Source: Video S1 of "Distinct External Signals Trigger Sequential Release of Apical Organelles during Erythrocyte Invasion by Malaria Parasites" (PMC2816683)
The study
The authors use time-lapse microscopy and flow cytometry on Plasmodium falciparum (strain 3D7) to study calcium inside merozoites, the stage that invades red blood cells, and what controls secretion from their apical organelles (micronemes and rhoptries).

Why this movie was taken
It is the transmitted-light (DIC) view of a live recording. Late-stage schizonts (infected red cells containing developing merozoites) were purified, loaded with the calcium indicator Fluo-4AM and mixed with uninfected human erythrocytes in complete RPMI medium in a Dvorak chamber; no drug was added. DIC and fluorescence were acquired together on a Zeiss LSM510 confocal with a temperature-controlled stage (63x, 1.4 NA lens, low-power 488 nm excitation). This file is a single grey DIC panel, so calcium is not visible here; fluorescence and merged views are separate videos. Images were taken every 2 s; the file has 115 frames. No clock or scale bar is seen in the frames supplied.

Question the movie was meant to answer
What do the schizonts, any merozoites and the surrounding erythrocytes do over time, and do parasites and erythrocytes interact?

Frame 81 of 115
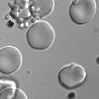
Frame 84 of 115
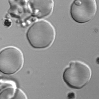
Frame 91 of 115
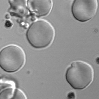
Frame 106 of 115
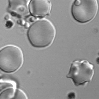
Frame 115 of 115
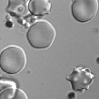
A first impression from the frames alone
Crenation may start on the parasite's side and spread across the host, not appear everywhere at once. Seen: at frames 98-101 the jagged margin is mainly near the merozoite and along the left and lower edge. At 105-106 spikes cover the left, upper and lower margins while part of the right margin is still a smooth curve. By 108-111 that side has spikes too. On the upper erythrocyte the scallops at 105-115 are mostly along the lower margin, nearest its attached merozoites. Established: echinocytosis commonly follows merozoite entry, and its cause is debated. Inference: graded onset from the parasite side would favour a local source (rhoptry lipid or protein inserted in the membrane, or local ion leak) that spreads through the membrane, over a uniform loss of volume. Cell rotation or focus could mimic the gradient.

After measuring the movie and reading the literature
Invaded red cell turns spiky one side first
In one red blood cell just entered by a malaria parasite, spikes appeared on one side of the visible edge several seconds before the other, but the lead side is offset from the parasite and this single movie cannot say whether the spiking spread from the entry point.

What decides the claim cannot be tested here: it needs several invasions, a 3D view and a readable margin at the parasite itself. There is one scorable cell (1 of 1), one focal plane, and almost no detection power at the notch (a synthetic 2-pixel bump is found in 8% of frames). The claim that crenation spreads from the parasite is therefore neither shown nor excluded.

What is seen. After entry the lower red cell resettles and turns spiky 52-58 seconds after the merozoite last protrudes, the familiar echinocytosis. The rim does not crenate all at once in this plane. It flattens beside the parasite at frames 97-98, facets form on the left and lower sides at 99-101, a clear spike stands at lower left at 102, and the right side follows at about 105-111. Ninety degrees to the left of the parasite roughness reaches about 1.1 pixels at 102-104; ninety degrees to the right it is 0.2-0.3, although detection there is no worse. Simple circular spread from the parasite is thus contradicted in this cell.

Whether a lopsided spread occurred is open. My first correlation between onset and distance was about zero, but it discarded windows that never crenated. Counting those as last, the correlation with the parasite as origin ranges from 0.00 to 0.75 over nine settings, never negative, and falls to between -0.19 and 0.78 without the notch sector. An origin 45-90 degrees left of the parasite fits better in nine of nine settings, once by only 0.01. The far side is late or never crosses in most. Against my preferred reading of uneven nucleation, the edge beside the parasite is also among the first to change.

The outline contracts as spikes form, by about 24% in projected area, so whole-cell rounding accompanies the local events. Tilt after the cell stood on edge may shape the order. Cause is untested: lipid insertion, ion leak and volume loss are not separated, and the dye reports parasite, not host, calcium. The upper cell is cropped and in contact with others; the two other videos are the same recording.

The source paper pictures this crenation in Figure 1 without discussing it; Figures S1 and S2 do not address it. The nearest work, PMC8206130, times echinocytosis stages in 3D and favours membrane remodelling. What remains is only the rim order relative to the parasite, in one cell. Low interest as it stands; a 3D membrane recording of many invasions would settle it.

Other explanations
(1) Spread from the parasite side (first reader), possibly lopsided. For: flattening beside the merozoite at 97-98; far sectors latest in most settings; rho 0.00-0.75, never negative with all 8 sectors. Against: the first clear spike is about 65-95 deg round; the two 90-deg positions differ 3-6-fold, so simple circular spread is contradicted; origins 45-90 deg left fit better in 9 of 9 settings; rho about 0 in the earlier analysis. About 25%.
(2) Tilt, focus and directional DIC contrast create the order. For: cell on edge at 66-76, unevenly thick rim at 84-90. Against: asymmetry holds at three thresholds, the smooth side is no less sensitive to injected bumps, and right-hand bumps are detected later. Injected bumps do not mimic out-of-plane tilt, so not excluded. About 20% as main cause.
(3) Rotation: in-plane turning about 0 before 102, too small; out-of-plane turning not excluded.
(4) Simultaneous onset: contradicted in the focal section, untested in 3D.
Rhoptry lipid, ion leak and water loss are not separated by this movie; Fluo-4 signal is in parasites, so host calcium cannot be read.

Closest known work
Nearest: PMC8206130 (opened), 4D lattice light-sheet of P. falciparum invasion; times first undulations (echinocyte I) to 10 or more spicules (echinocyte III), sees reduced volume rise after entry, argues for membrane remodelling or rhoptry material, no Gardos link, local tethers at the attachment site with inhibitors. Same: staged echinocytosis and rounding. Left over here: only the order of spicules round the rim relative to the parasite, which the passages read do not map.
PMC4344246 (passages): 31-38 s from internalisation to echinocytosis, in 73-92% of invasions. 
PMC6750612 (passages): RAMA-null merozoites deform cells but never cause echinocytosis. 
PMC3515438 (passages): onset 30-70 s after internalisation. 
PMC10113305 (abstract only): PIEZO1 activation gives calcium rise and echinocytosis. 
PMC6033891 (opened): no match. 
Searches for onset site or spread found no map; they cover open papers only.

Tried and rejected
Two threshold segmentations leaked and a shortest-path tracer cut off spikes. The uninvaded neighbour was a poor control at 170-300 deg because merozoites touch it, and the same cell's frames 24-50 failed at 35-37, so frames 84-96 of the same cell were the baseline. The correlation in a check was superseded because it ignored never-crossing windows; a check replaced it and was kinder to the first reader's idea. Upper erythrocyte dropped as cropped. Out-of-plane tilt and host calcium could not be tested.

